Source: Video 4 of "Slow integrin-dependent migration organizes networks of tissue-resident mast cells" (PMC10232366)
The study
The authors ask how mast cells, long-lived immune cells resident in tissues, move and position themselves, and what part integrin adhesion receptors play. They compare normal mouse mast cells with cells lacking talin-1, a protein that activates integrins and couples them to the actin cytoskeleton.

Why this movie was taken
It belongs to the experiments on cells in a confined space. Bone marrow-derived mast cells, coated with anti-DNP IgE and stimulated with DNP-HSA, were injected between an agarose layer and a fibronectin-coated surface (glass according to the methods, plastic according to the caption). They express Lifeact-GFP, which labels filamentous actin (shown in grey, brighter where there is more signal). TIRF microscopy shows only the part of the cell close to the lower surface; the title card says the view is at the leading edge. Left panel: wild type (WT). Right panel: talin-1 knockout (Tln1−/−). The movie opens with a title card. Frame interval, total duration and scale are not given in the material available.

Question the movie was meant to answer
How do the cell edge and the actin behind it behave over time in cells with and without talin-1?

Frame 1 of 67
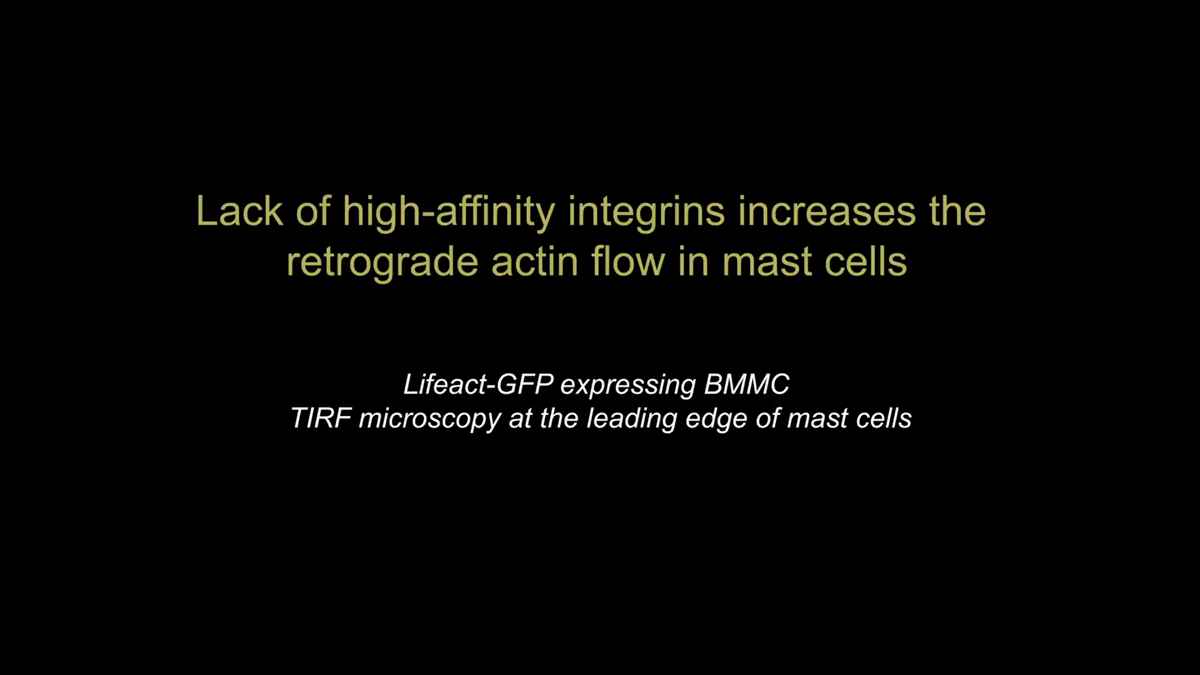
A mast cell pushes its front forward by polymerising actin against the plasma membrane. As filaments grow, membrane tension and myosin II pull drive part of the network back toward the cell body, so edge advance is roughly polymerisation minus this retrograde flow. In other migrating cells, talin opens integrins into their high-affinity state and links their tails to actin; this molecular clutch grips the moving network, slows it and turns polymerisation into protrusion and traction on fibronectin. Without talin-1 the clutch should slip, so the same polymerisation would probably feed faster rearward flow and less stable edge advance, although confinement under agarose may let cells push forward through friction alone. IgE crosslinked by DNP-HSA signals through FcεRI, which is known to stimulate actin remodelling and integrin activation, so the wild-type cell should have its clutch engaged.

No cell is visible yet: this frame is a title card, and its statement that losing high-affinity integrins increases retrograde flow is the authors' conclusion, still to be checked. The tests will be whether Lifeact-labelled features move rearward relative to the substrate, and whether the edge advances, stalls or retracts. Because TIRF sees only the ventral actin, a dimming edge could mean lift-off rather than filament loss.

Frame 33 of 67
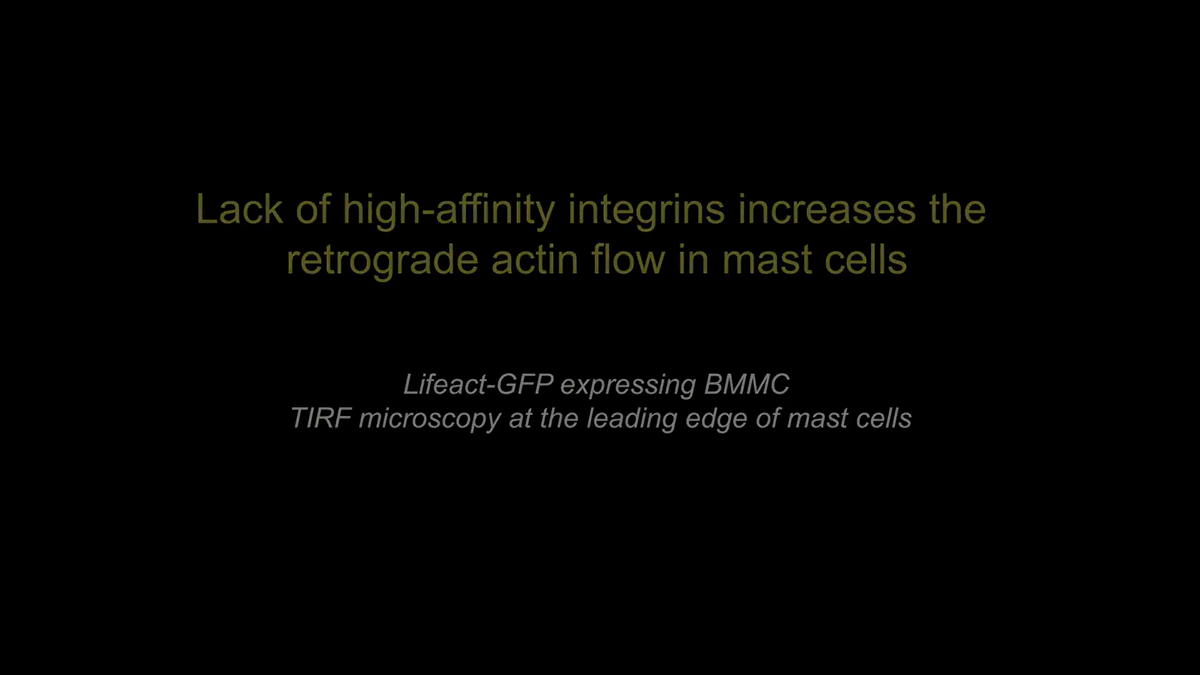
No mast cell has come into view yet: the title card only fades out over this interval, so neither genotype's actin can be judged, and the dimming is an editing transition with no Lifeact signal behind it. The clutch prediction therefore stands untested.

One point will matter when the cells appear. Retrograde flow and edge position are separate readouts: a wild-type and a talin-1-deficient cell could hold their edges equally still while the actin behind them moves at very different speeds, because a stationary edge only means that polymerisation and rearward flow balance. Faster flow in the knockout would fit a slipping clutch, but stronger myosin II pull or faster polymerisation against the membrane could also contribute, and Lifeact alone cannot separate these. With no frame interval or scale given, any comparison of the two cells will be relative, and only if both panels share the same timing and magnification.

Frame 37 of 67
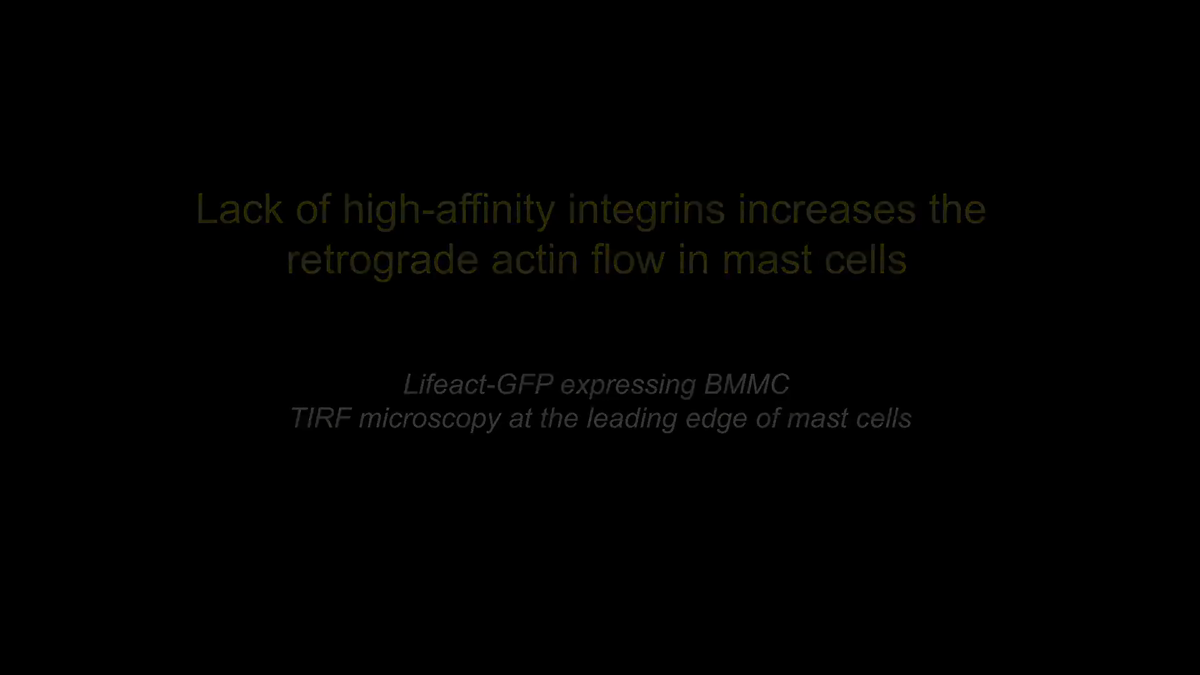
Neither mast cell is in view yet: the title card is still fading, even with the frame brightened no Lifeact-GFP signal shows behind it, and so this interval says nothing about actin flow or edge movement in either genotype. The clutch prediction is neither supported nor weakened.

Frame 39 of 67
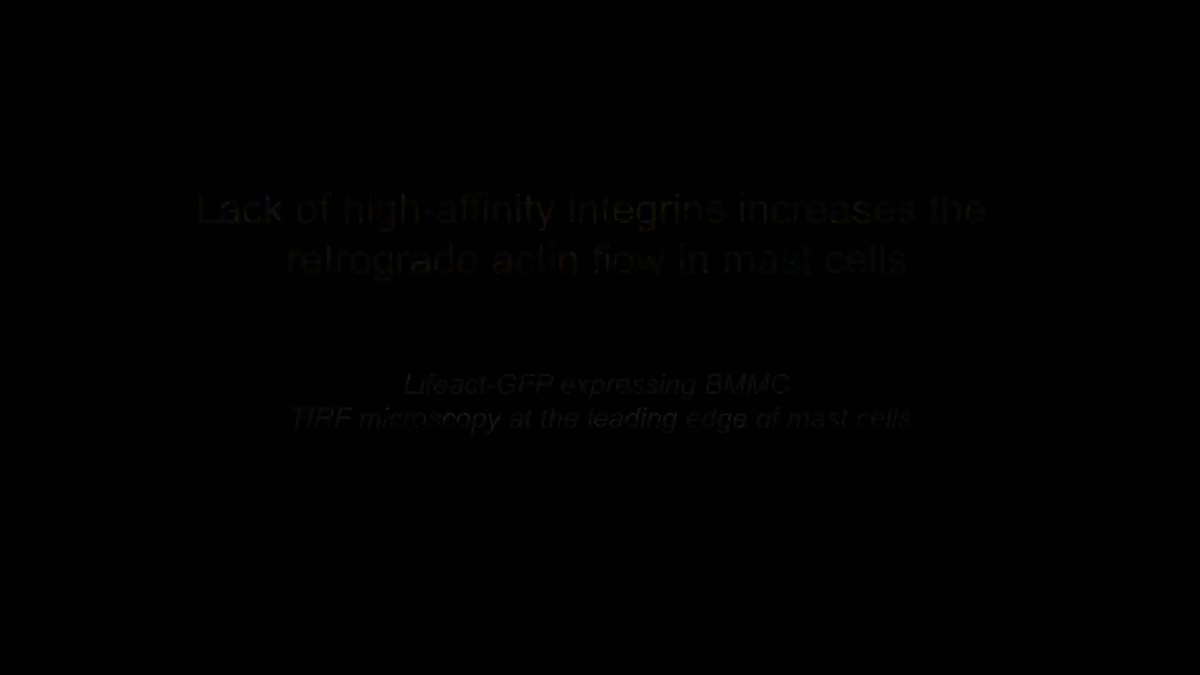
The mast cells are still out of view: the title card has almost finished fading, and no Lifeact-GFP signal from either the wild-type or the talin-1-deficient cell shows behind it, even with strong brightening. The system therefore gives no reading of actin flow or edge behaviour over this interval, and the clutch prediction stays untested. With 28 frames left, any conclusion about flow will have to rest on a short stretch of recording, so actin features must stay recognisable from one frame to the next for their rearward movement to be followed.

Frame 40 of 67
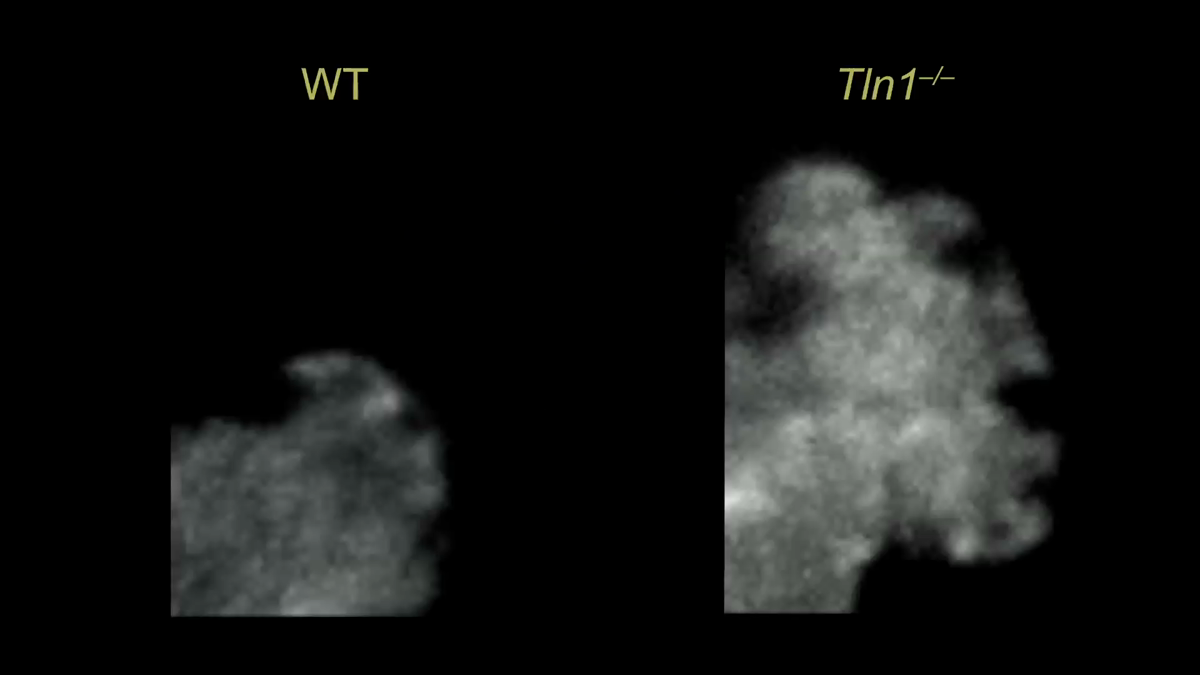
Both mast cells are now in view, and each builds a sheet of ventral actin at its front, so talin-1 is not needed to assemble filaments there or to bring the cell close to the substrate. The knockout's broad Lifeact footprint probably reflects the agarose pressing the cell down, since TIRF reports closeness and not integrin adhesion.

The wild-type front is a fairly compact, rounded lobe, with denser actin along its rim and in a patch just behind it, consistent with polymerisation at the membrane. The talin-deficient front is split into several lobes separated by clefts, and some outer lobes are dimmer than the interior, meaning sparser actin or membrane lifting off the surface. Uneven, poorly anchored protrusion could give this shape, but one cell at one moment cannot show that it comes from losing talin. The knockout's brighter signal may simply be reporter expression or display scaling. Flow remains untested until actin features can be followed.

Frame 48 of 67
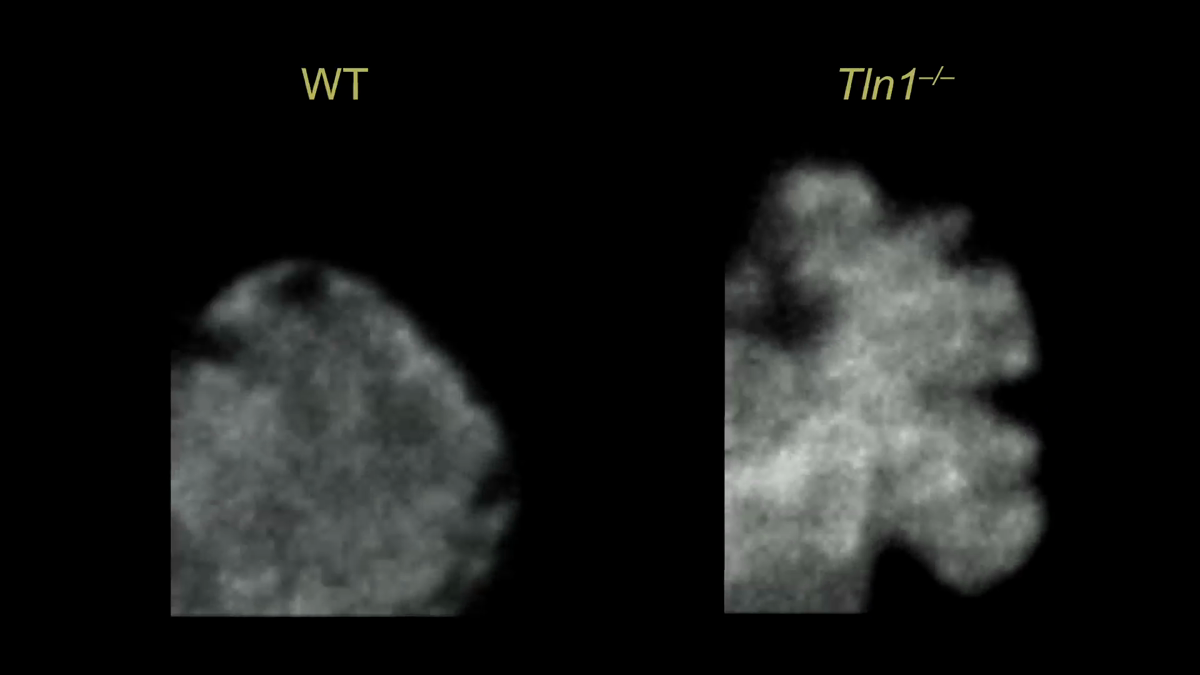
The wild-type mast cell is converting actin assembly into net advance, while the talin-1-deficient cell assembles actin at an edge that stays in place. The wild-type footprint grows by about 70%, outward both ahead and to the side. It puts out small projections separated by a notch, and the notch is then bridged by a smooth, actin-rich rim enclosing a dark spot, probably membrane not yet close to the substrate.

The knockout bridges gaps too: rims close off a pocket in its upper lobe, which fills with Lifeact signal, and smooth over the gap between its lower lobes, which then partly reopens. The lowest lobe extends, but the far margin holds or slips back slightly and the main cleft deepens. Behind that margin, the fine ventral actin pattern shifts inward from frame to frame, on average about three to four times as far as in the wild type. A held edge with actin moving rearward behind it is what polymerisation cancelled by retrograde flow should look like, and in Xenopus cells talin depletion also speeds lamellipodial flow (PMC10733299). The pattern changes within about a frame, so this is a population average, assuming equal timing and magnification. Lobes and clefts also occur in the wild type, so lobing alone is weaker evidence for talin loss than I suggested.

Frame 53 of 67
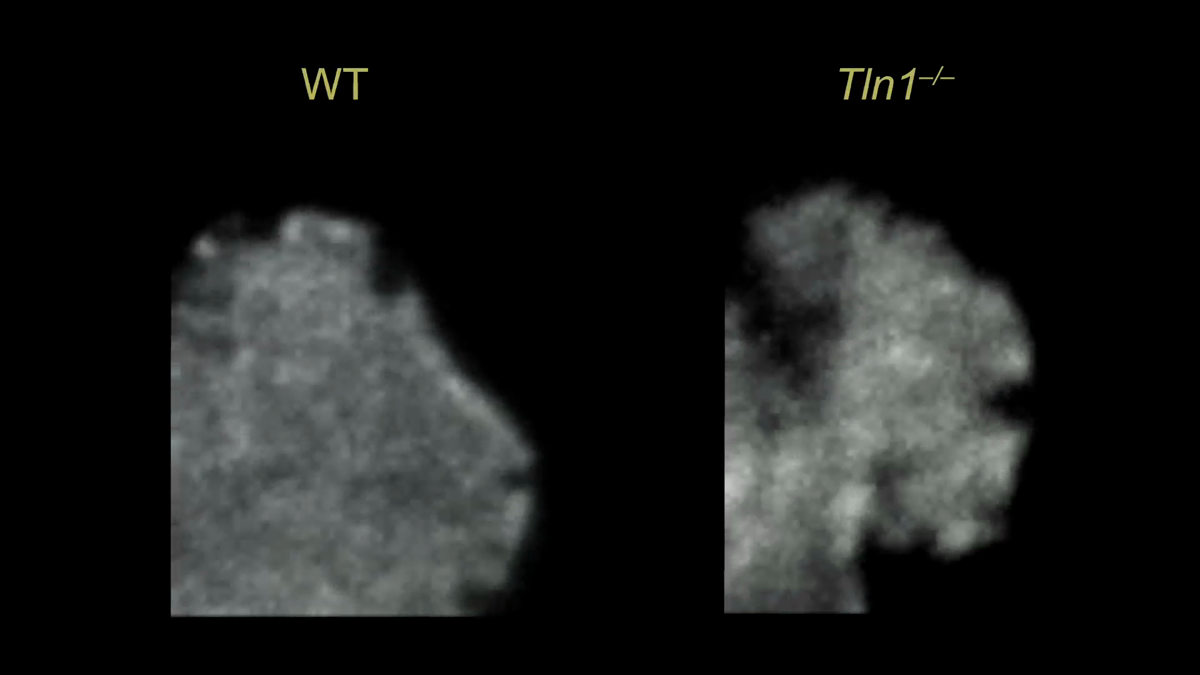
The wild-type mast cell keeps advancing, then slows, as if protrusion and resistance are coming into balance. Its front moves well outward at first and the dark pocket behind the rim fills with Lifeact signal, supporting the idea that this membrane had not yet come close to the substrate. Its flank straightens into a slightly concave, actin-rich rim between two corners. In other adherent cells, such arcs form where tension pulls on membrane between anchored points, so integrin attachment at the corners is possible here. A notch beside the front lobe deepens, and the front's other side becomes patchy.

The talin-1-deficient cell loses ground, its footprint shrinking by about an eighth: its top lobe slips back early and its lowest lobe retracts, undoing its earlier extension. Its ventral actin pattern still moves inward several times faster than in the wild type, so filaments persist at the edge while the network behind is carried rearward, consistent with weak anchorage. Behind the upper lobe a dark zone widens markedly, through disassembly, transport or lift-off. A thin rim briefly spans the main cleft, then disappears, but the smaller clefts fill, so clefting separates the genotypes poorly.

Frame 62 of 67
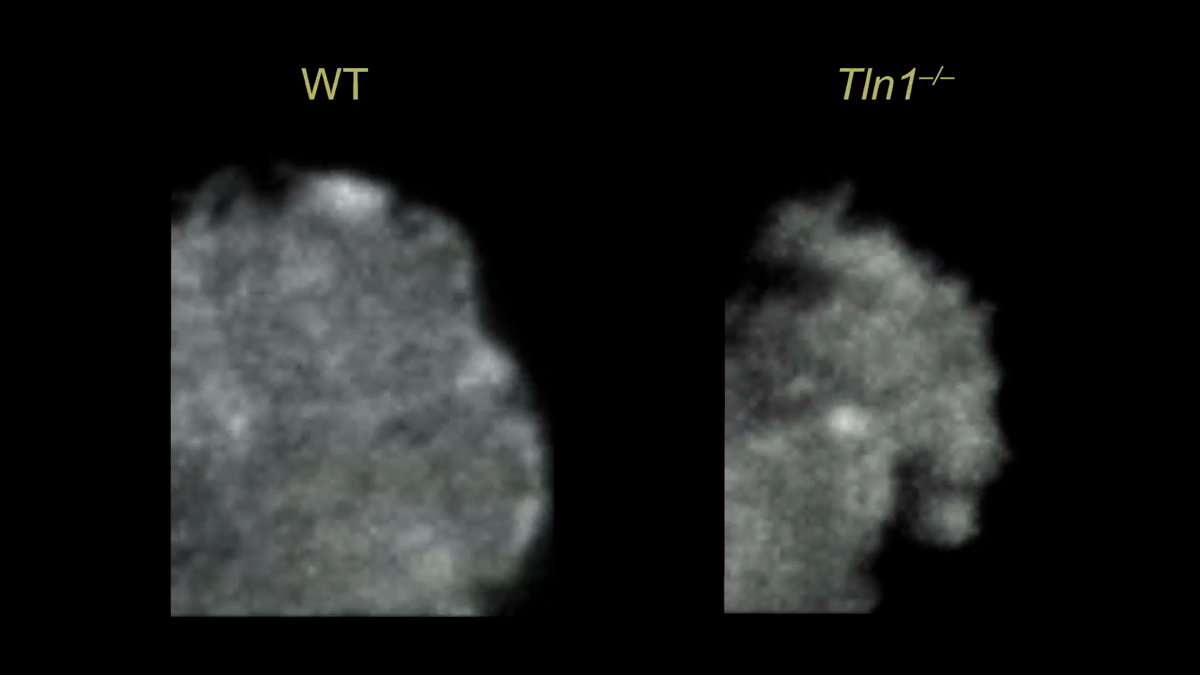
The wild-type mast cell keeps gaining ground by bridging and filling gaps, so its earlier slowing was only a pause. The deep notch is overtaken by a projection from the flank, then enclosed by a thin actin rim whose dark pocket fills with Lifeact signal. The front moves modestly forward with dense actin at its tip. The concave flank breaks into two outward bulges beside a bright actin patch; its upper corner has moved forward, which weakens my idea of a fixed integrin anchor there.

The talin-1-deficient cell also closes its main cleft. Its outer margin holds for a few frames, then withdraws and becomes ragged. The lowest lobe shrinks to a bright tip on a dim neck. Inward movement of its ventral actin is fast at the start of the interval and becomes slower and more variable later, so rearward transport and withdrawal are not locked together. Filaments remain throughout, so the shortfall looks like holding extended membrane in place, consistent with clutch slippage, though stronger contraction could also do it. The dark zone behind the upper lobe stays broad, then partly refills. A bright interior actin spot appears late and stays nearly in place, so it is not simply carried along by the earlier fast flow.

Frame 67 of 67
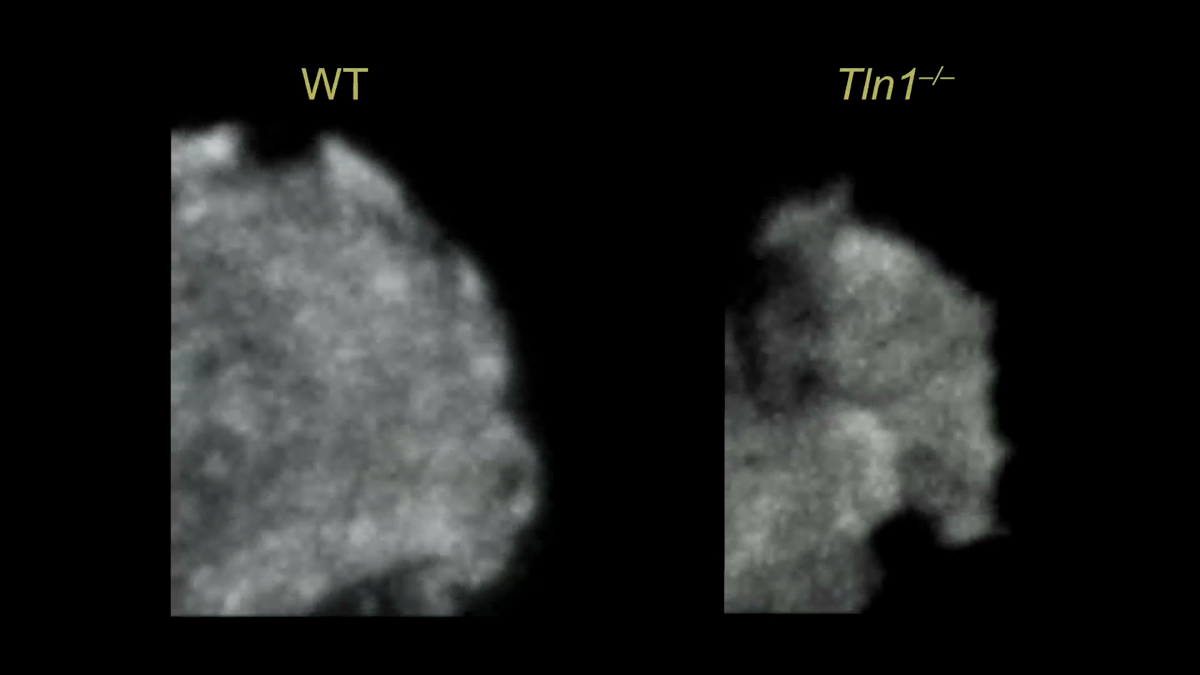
The wild-type mast cell's overall advance nearly stalls, with forward gain now confined to local lobes. A second actin-rich lobe pushes out beside the first, which lengthens into a point. The upper shoulder dims and slips back, then moves forward again, and on the lower flank a small gap opens and is rimmed over. Farther back, Lifeact signal clears from part of the lower edge, so wild-type cells also withdraw or lift membrane locally. Its ventral signal brightens across the sheet, meaning denser actin or closer contact, though uneven illumination could add to this.

The talin-1-deficient cell's outer margin now roughly holds, so its withdrawal was not continuous, and inward movement of its ventral actin has slowed to about the wild-type rate. Slower polymerisation, weaker contraction or more friction could each do this. Behind the upper lobe the partly refilled dark zone enlarges again. The gap above the lowest lobe partly fills, bordered by a bright actin band, while the spike on the upper lobe stays put, suggesting some talin-independent attachment or friction. The bright interior spot vanished at once.

Overall, ventral actin moved rearward about three times faster in the knockout for the whole recording, mostly before this interval. This fits a slipping clutch, in one cell per genotype.

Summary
A mast cell moves its front by polymerising actin against the membrane; in other cells, talin-linked integrins grip this network so that growth becomes advance rather than rearward flow. Frames 1–39 are title card or fade. From frame 40, both cells show actin-rich ventral fronts, so talin-1 is not needed to build them.

The wild-type footprint roughly doubled by frame 53, ahead and sideways, bridging notches with actin rims and filling behind them. It kept growing to about frame 62, then nearly stalled, with only local lobes advancing and the lower margin withdrawing or lifting. Its fine actin pattern moved rearward only slightly throughout.

The talin-1-deficient cell first filled its dim outer lobes at an edge that held (frames 40–48), then lost about a fifth of its footprint. Its outer margin withdrew until about frame 61 and roughly held to 67. Ventral actin behind the edge moved inward clearly faster than in the wild type, most strongly in frames 40–57, and slowed to a similar rate by 62–67. Actin remained at the edge. The knockout can therefore assemble filaments and close clefts, but did not turn them into lasting net advance.

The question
The movie answers this for these two cells. At the edge, the wild type advances in bursts with local setbacks (frames 40, 48, 53, 62, 67), whereas the talin-1-deficient edge holds, withdraws and then holds again. Behind it, average frame-to-frame matching of the actin pattern shows rearward movement about three times faster without talin-1. While the knockout edge held (40–48), its actin already moved inward, so retraction of the edge does not explain the difference. This supports the title card's claim and fits a slipping clutch, as in talin-depleted Xenopus cells (PMC10733299); stronger contraction could add to it. The pattern changes within about a frame, so individual features could not be followed for long. The ratio assumes equal frame interval and magnification, and one cell per genotype cannot establish a general difference.

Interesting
1. Both genotypes bridge gaps with a thin actin rim, and enclosed dark pockets then fill (wild type, frames 47–50 and 55–58; knockout, 42–48 and 54–57). Membrane may advance above the surface before settling, without needing talin-1. The sequence is clear; its cause is uncertain. Imaging a membrane dye in TIRF and widefield together would separate lift-off from missing actin.

2. The knockout's rearward actin movement slows late, when its margin stops withdrawing (62–67). Polymerisation may have fallen, contraction eased or friction risen. The slowing is measured over few frames; the cause is a guess. Speckle imaging with myosin II or Arp2/3 inhibition would separate these.

3. The dark zone behind the knockout's upper lobe nearly doubles by frame 53, partly refills by 62 and enlarges again by 67, while a spike on that lobe stays put (62–67). Ventral contact or actin there may come and go beside a talin-independent hold. The fluctuation is clear, the mechanism unknown. Interference reflection microscopy with Lifeact would separate contact from actin loss; blocking integrins or using a non-adhesive coating would test the hold.

